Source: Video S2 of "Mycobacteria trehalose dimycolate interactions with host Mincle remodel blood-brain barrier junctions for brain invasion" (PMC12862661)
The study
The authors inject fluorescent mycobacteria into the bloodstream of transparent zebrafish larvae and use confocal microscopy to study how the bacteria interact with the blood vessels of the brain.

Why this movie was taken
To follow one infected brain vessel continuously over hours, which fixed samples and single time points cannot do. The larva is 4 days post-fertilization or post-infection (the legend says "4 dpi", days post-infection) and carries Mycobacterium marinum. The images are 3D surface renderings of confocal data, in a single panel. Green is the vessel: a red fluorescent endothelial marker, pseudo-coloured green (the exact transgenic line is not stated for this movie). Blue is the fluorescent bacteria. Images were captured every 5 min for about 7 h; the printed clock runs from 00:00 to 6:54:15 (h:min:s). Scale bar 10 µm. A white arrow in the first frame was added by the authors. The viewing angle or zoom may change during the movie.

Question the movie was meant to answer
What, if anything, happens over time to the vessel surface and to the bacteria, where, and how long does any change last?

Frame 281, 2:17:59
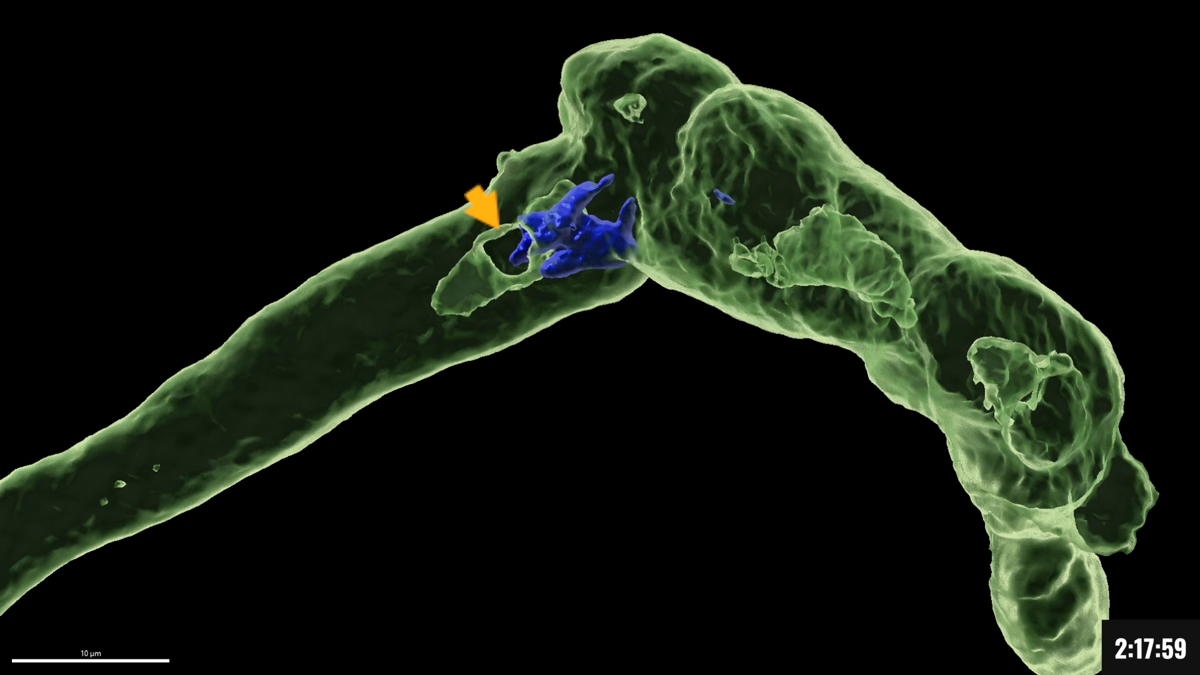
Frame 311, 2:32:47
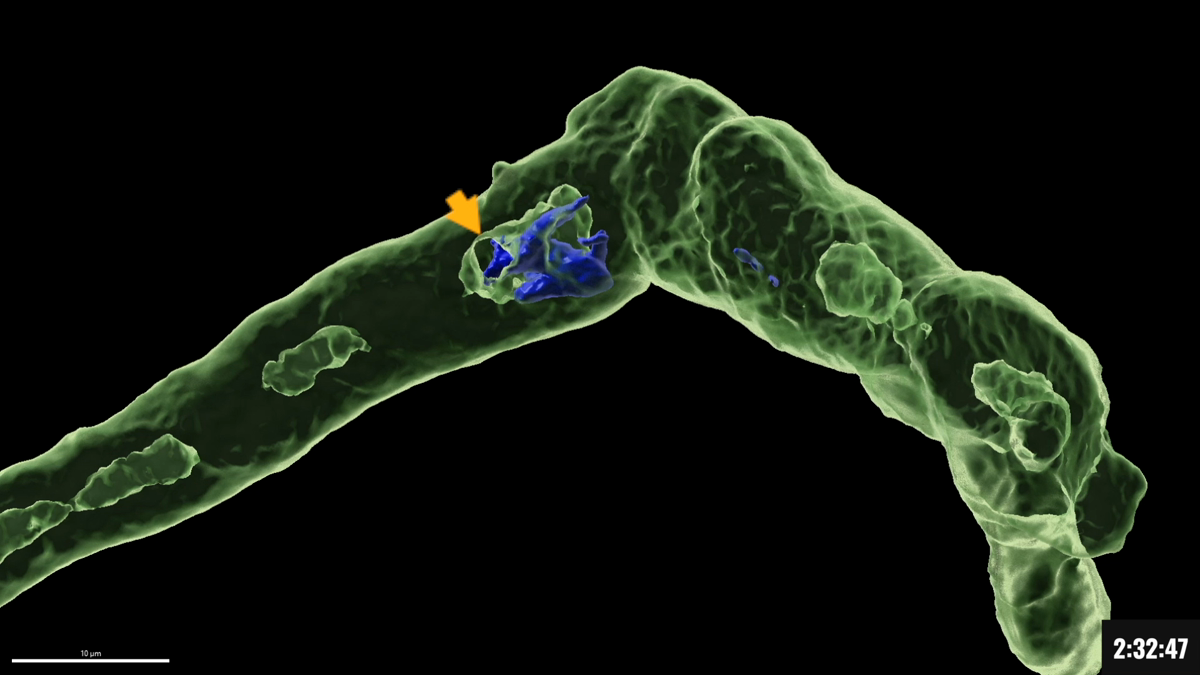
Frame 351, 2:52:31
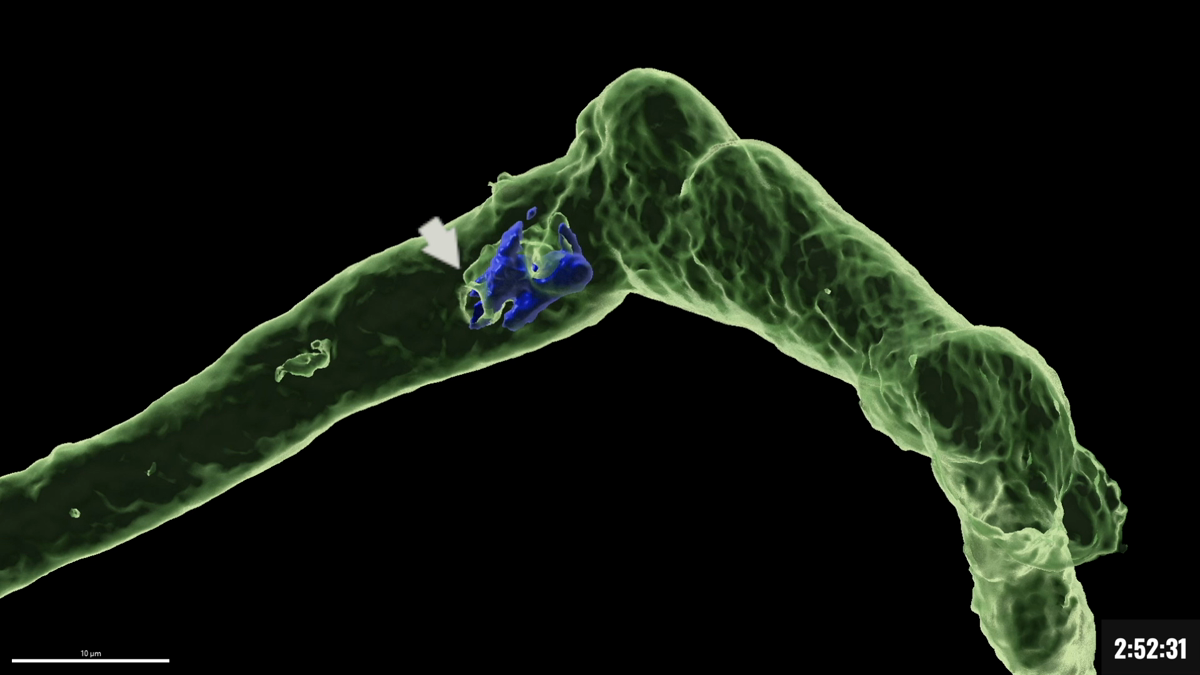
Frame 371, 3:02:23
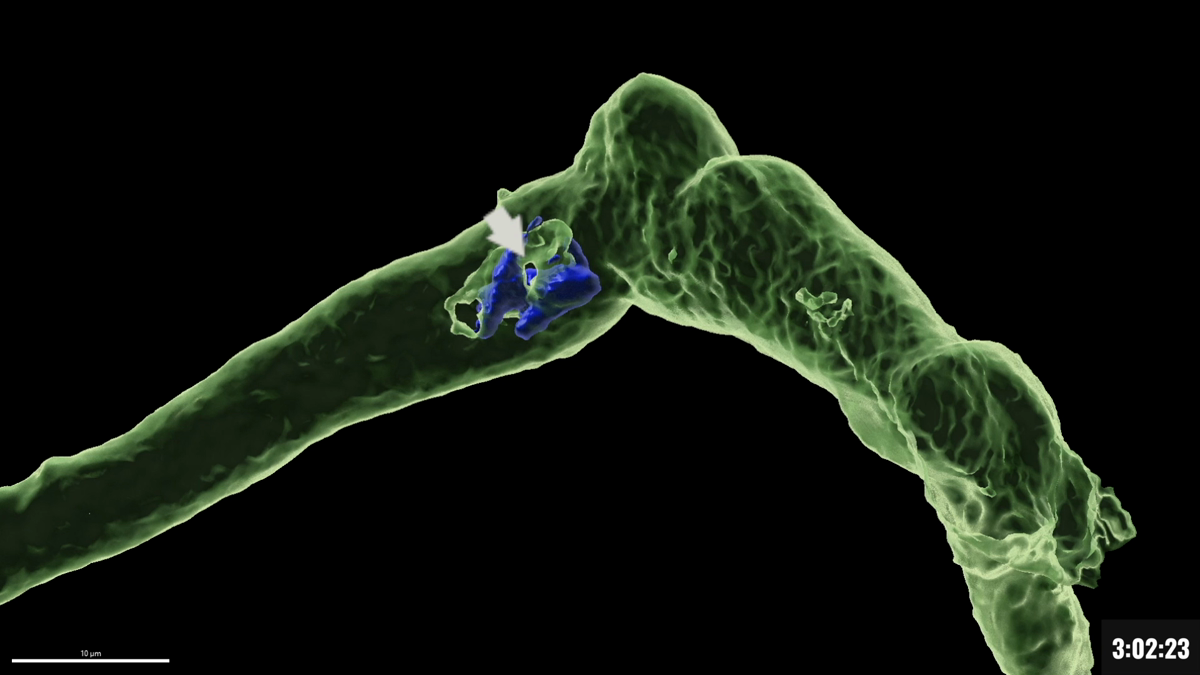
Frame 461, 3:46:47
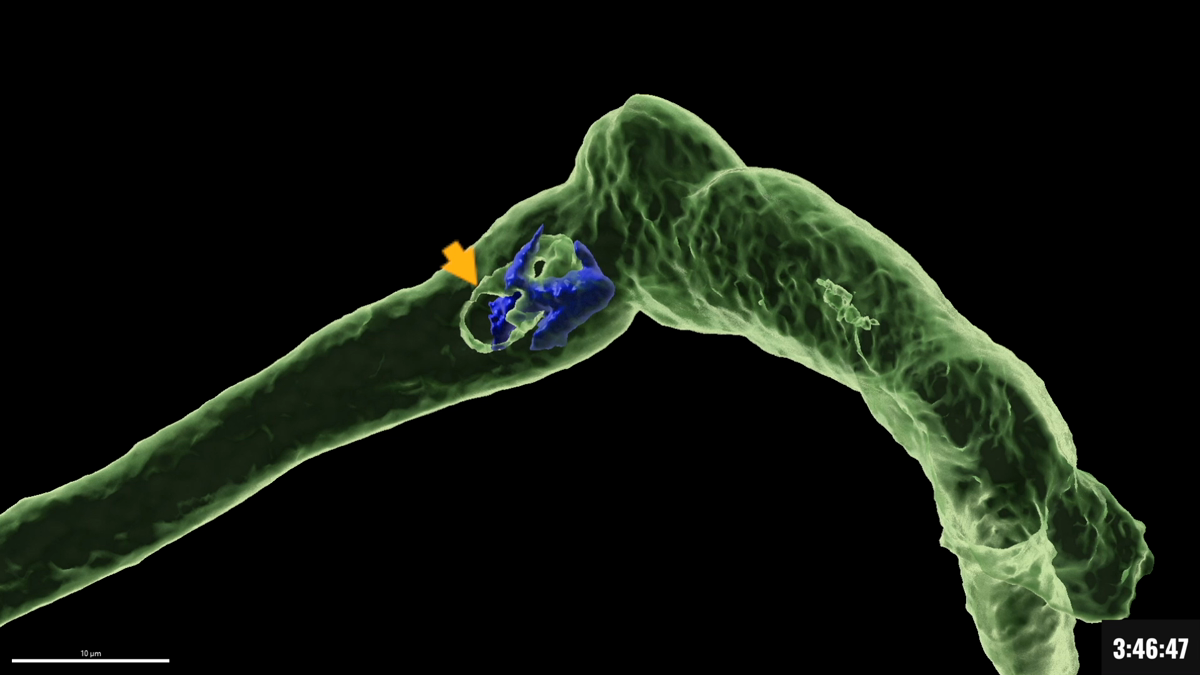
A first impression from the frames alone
One arm collapses progressively while the bacteria-filled segment stays wide. Seen in frames: the straight arm narrows from about 10 µm to about 3 µm, ending as a thin cord, while the bacterial segment stays near 11 µm. Its internal patches dwindle early. The arm beyond the bend thins far less. Established knowledge: zebrafish brain vessels that lose flow narrow and can be pruned. Inference: the microcolony may plug the vessel, hold its own segment open like a stent and cause one-sided collapse. Contraction by pericytes or marker loss in that arm could contribute.

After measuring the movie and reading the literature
Vessel beside a bacterial clump narrows over hours
In one infected fish brain vessel filmed for seven hours, the stretch on one side of a bacterial clump shrinks from about 10 to 3 micrometres, the other side shrinks about half as much, and the part holding the clump stays wide.

No flow tracer, raw intensity, pericyte reporter or uninfected vessel accompanies this movie, so the cause of what follows is untested. The evidence is one vessel in one larva.

A clump of M. marinum sits at the bend of a zebrafish brain vessel about 10 µm wide. After about 1 h 40 min the straight arm begins to thin, and by the end, 23-28 µm from the bend, it is a smooth 3.1 µm cord (from 9.9 µm), while the segment with the bacteria goes only from 11.8 to 11.2 µm. The far part of that arm leads and the base beside the colony loses only 8%, which leaves a funnel whose wide mouth holds the bacteria.

The first reader said that the other arm thins far less. Measured from the bend, it loses 24-38%, mostly between 4.3 and 5 h; my own first, lower value was affected by drift. So both flanks narrow, one about twice as much as the other, and 'one arm collapses' should be read that way. The straight arm is narrower in 83 of 84 usable time points, partly because it started slightly narrower.

Zoom is constant, drift is corrected, and fading of the marker should have torn the surface rather than left a smooth tube (inference). The authors' surface threshold cannot be checked. Dwindling internal patches are too erratic to prove lumen closure.

Obstruction by the colony is a plausible cause: in this infection most colonised vessels have absent or limited flow and bulge at the colony, and blocked zebrafish brain vessels thin and are pruned. Against a purely local cause, both arms thin, and heart suppression by anaesthetic promotes collapse in larvae. Against a purely general cause are the asymmetry, the weak step-to-step correlation of the arms (0.17), and an uninfected vessel that stayed constant during comparable imaging in a related study. I put local obstruction at about one in two.

The source paper does not report the narrowing: it counts gaps from this movie, crops Figure 4E around the colony and ends it at 4:25. The other movie has no time axis.

The pattern itself is already published for another bacterium. Group B Streptococcus colonies give 11.6 µm at the colony and 3.5 µm beside it, against 5.8 µm uninfected. What is left as new is the time course beside one M. marinum colony, its unequal sides and its distal lead. I rate it a real observation and a new case of a known kind. The deciding test is red cells or a plasma tracer in both arms during thinning, with an uninfected vessel in the same fish.

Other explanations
1) General loss of blood pressure or heart rate in an embedded, anaesthetised larva (about 25%, raised after). For: both arms thin; anaesthetised before imaging; heartbeat suppression with MS222 increases vessel collapse in larvae. Against: about twofold asymmetry and different timing; short-term changes of the two arms correlate only weakly (0.17 for step changes, 0.24 detrended; an earlier drift-affected estimate was 0.41); in the Streptococcus study an uninfected vessel kept constant diameter over 4-11 h post-infection imaging. Not excluded.
2) Active contraction or developmental pruning independent of the colony (about 15%). For: the distal part leads. No reporter; cannot be separated from passive collapse.
3) Rendering, bleaching or focus (about 10%). Against: fading should leave holes or fragments, not a smooth 3 µm tube (inference); zoom is constant and arm tilt in the image changes only about 5-6 degrees; the far left end is slightly wider than mid-arm at the end (53 versus 44-46 px), unlike a tilted tube leaving the stack. Raw slices unavailable, so not excluded.

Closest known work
NEAREST: PMC12244714 (opened), Group B Streptococcus in zebrafish larval brain vessels. Same: wide at the microcolony (11.6 µm), narrow directly beside it (3.5 versus 5.8 µm). Different: another bacterium that lyses the endothelium; adjacent constriction is given at 20 h, and the time course described is dilation.
PMC12431238 (opened): M. marinum in zebrafish brain; colonies widen vessels, block flow, mostly transiently; likened to beading with alternating narrowing and dilation, but only dilation is measured in the passages read.
PMC3419171 (opened): low flow or bead blockage leads to thinning, collapse and pruning in zebrafish midbrain; no infection.
PMC5919759 (opened): obstructed mouse cortical capillaries that do not recanalise are pruned, from a pinched end.
PMC6699134 (opened): tumour cells arrested in mouse brain vessels induce constriction and plugs on both sides.
LEFT AS NEW: the continuous time course of flank narrowing beside one M. marinum colony, its unequal sides and its distal lead.

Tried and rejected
Zoom change: rejected, scale bar constant. Drift sampling another stretch: straight arm holds up when measured from the elbow; the same correction made the other arm's loss larger (24-38% rather than 23%), so I withdraw 'thins far less'. Image threshold: no effect. Uniform shrinkage of everything: rejected, the colony segment loses 5%. Colony growth as driver: no trend in blue area, a weak measure on a rendering. Patch loss as proof of lumen closure: rejected as proof, the measure is erratic.

